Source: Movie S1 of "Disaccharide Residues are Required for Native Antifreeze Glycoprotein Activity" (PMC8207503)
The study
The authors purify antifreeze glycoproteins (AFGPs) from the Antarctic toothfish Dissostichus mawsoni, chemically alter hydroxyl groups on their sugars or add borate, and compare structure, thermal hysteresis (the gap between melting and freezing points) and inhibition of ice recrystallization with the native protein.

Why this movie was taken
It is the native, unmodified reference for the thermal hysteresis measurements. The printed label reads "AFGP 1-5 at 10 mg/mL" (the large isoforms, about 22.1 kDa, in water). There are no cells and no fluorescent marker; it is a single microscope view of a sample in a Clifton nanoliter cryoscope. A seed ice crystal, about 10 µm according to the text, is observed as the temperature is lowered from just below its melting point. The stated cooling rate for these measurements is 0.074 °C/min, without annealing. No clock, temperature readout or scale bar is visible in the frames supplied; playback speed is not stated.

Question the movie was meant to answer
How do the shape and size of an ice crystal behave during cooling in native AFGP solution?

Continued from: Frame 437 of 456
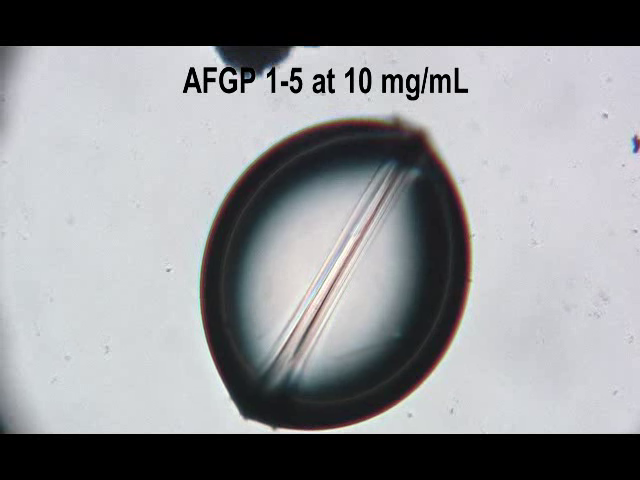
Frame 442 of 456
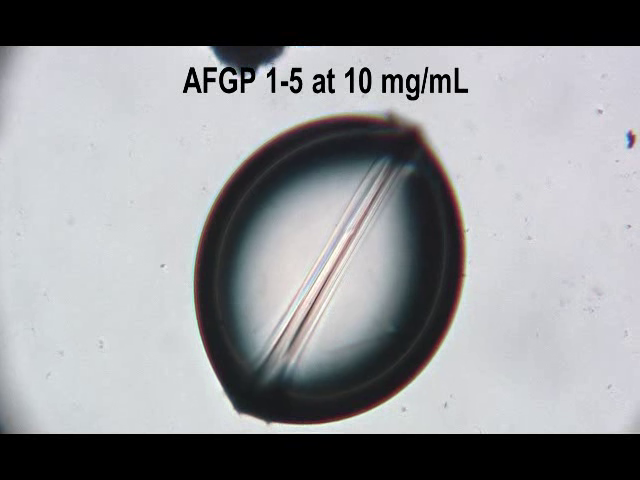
The ice still shows no resolvable growth or melting, so both its ends and its flanks remain stalled. The droplet drifts steadily, and the outside specks travel with it by nearly the same amount, so the stage or view is moving. The droplet keeps its length and width, and the distance between its two blunt caps does not change, so neither end of the shaft has pushed farther out.

Within the droplet, the ribs and the seed's old mark keep their spacing, and the regions beside the shaft still look liquid. The faint oblique edge and the small bright point at its end also move with the droplet without advancing, which makes an actively growing ice sheet less likely, though a stalled sheet or a surface crease remains possible.

Adsorbed AFGP may be holding the exposed ice, but with the temperature unseen, a held temperature would look the same.

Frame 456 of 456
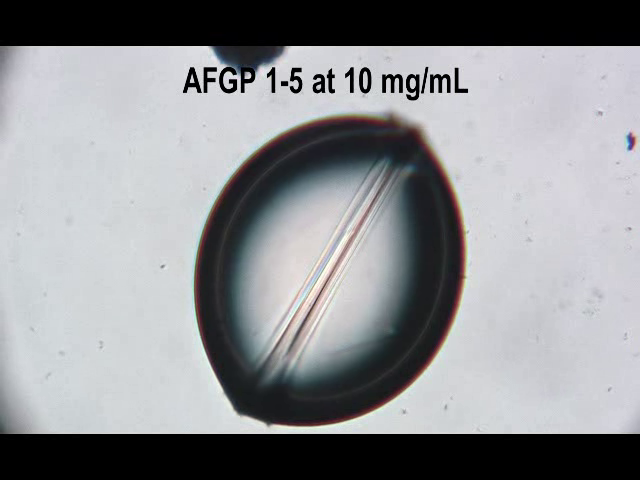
The ice ends the movie stalled at both tips and along its flanks. The droplet only jitters back and forth together with the outside specks, while its length, the blunt caps, the ribs and the seed's old mark keep their relations. The faint oblique edge looks clearer, but the specks sharpen too and its bright end point has not advanced, so this is probably better image detail rather than a growing sheet.

Across the movie, native AFGP did not keep the seed fixed. Ice grew first as a straight needle, later thickened into a ribbed shaft and pushed out the droplet's ends; the flanks stopped first and the ends later, without visible branches and with the flanking solution still looking liquid. That order fits AFGP restraining the sides more strongly than the tips. No sudden burst appeared, so much of this may be slow growth inside the hysteresis gap rather than loss of control. The final stall could mean renewed pinning or simply a held temperature. Without a temperature readout, the movie shows the growth pattern but cannot give the hysteresis value.

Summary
Toothfish AFGPs adsorb to ice, chiefly on prism planes in other work. The surface must then bulge between bound molecules, and this curvature lowers its local freezing point. Here a tiny seed in a liquid droplet first appeared unchanged, while a faint line near it darkened steadily from about frame 13, probably an early spicule. By frame 64 a straight needle extended from both sides of the seed, which had turned into line with it. By frame 94 the seed had slid inward while the needle lengthened, and by about frame 114 its inner tip had entered the droplet's dark margin. From about frame 160 that hidden tip probably pressed slowly on the droplet surface, while the shaft's width held steady to frame 201. The flanks then thickened into a ribbed shaft, and both ends broke the droplet's outline between about frames 270 and 300. Widening stopped by about frame 305; the ends went on until about frame 385, and no further growth was resolved to frame 456. AFGP probably restrained the sides more strongly than the ends. No burst was seen, so much of the growth may lie within the hysteresis gap, where c-axis growth is known for moderately active antifreeze proteins [PMC4233703].

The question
The movie answers the question partly. In native AFGP, the ice did not keep a fixed shape or size: it lengthened as a single straight needle (visible frames 33–114, then slowly in the margin), widened into a ribbed shaft (about 205–305) and stretched the droplet by roughly 12% along its axis (201–385). It then stalled, with no visible branches and apparently liquid solution beside it. In the study's companion movies, AFGP-ald gives a similar needle and ribbed shaft, whereas AFGP-car and AFGP-ipp seeds first grow as broader double-pointed crystals. The growth sequence is clear, but its relation to temperature is not. Without a temperature readout, clock or scale bar, the frames give no hysteresis value or growth rate, and cannot show whether the final stall was renewed pinning or a held temperature. The crystal axes were not identified, and no AFGP-free control is shown.

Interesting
1. Sides and ends stopped at different times: the flanks froze in place by about frame 305, while the ends kept stretching the droplet for roughly 80 more frames. The timing is clear, the cause uncertain. A temperature hold alone would not readily stop only the sides, so AFGP may re-cover the flanks first. Tracking fluorescent AFGP while logging temperature, including holds and different cooling rates, could test this.

2. The shaft became ribbed, with edges parallel to the original needle. These could be stacked layers, fused needles or flank ridges shaped by AFGP. I am confident of the lines, but not of their structure, since refraction could add some. Polarized or three-dimensional imaging and X-ray diffraction could tell whether this is one crystal and which axis lengthens.

3. The shaft finally stopped at its ends too, while the flanking solution stayed clear. Growing ice may have concentrated rejected AFGP there, strengthening pinning. The stall is clear, but this cause is only a guess. Mapping labelled AFGP beside the ice, then cooling further from a logged hold, could distinguish it from a temperature pause.

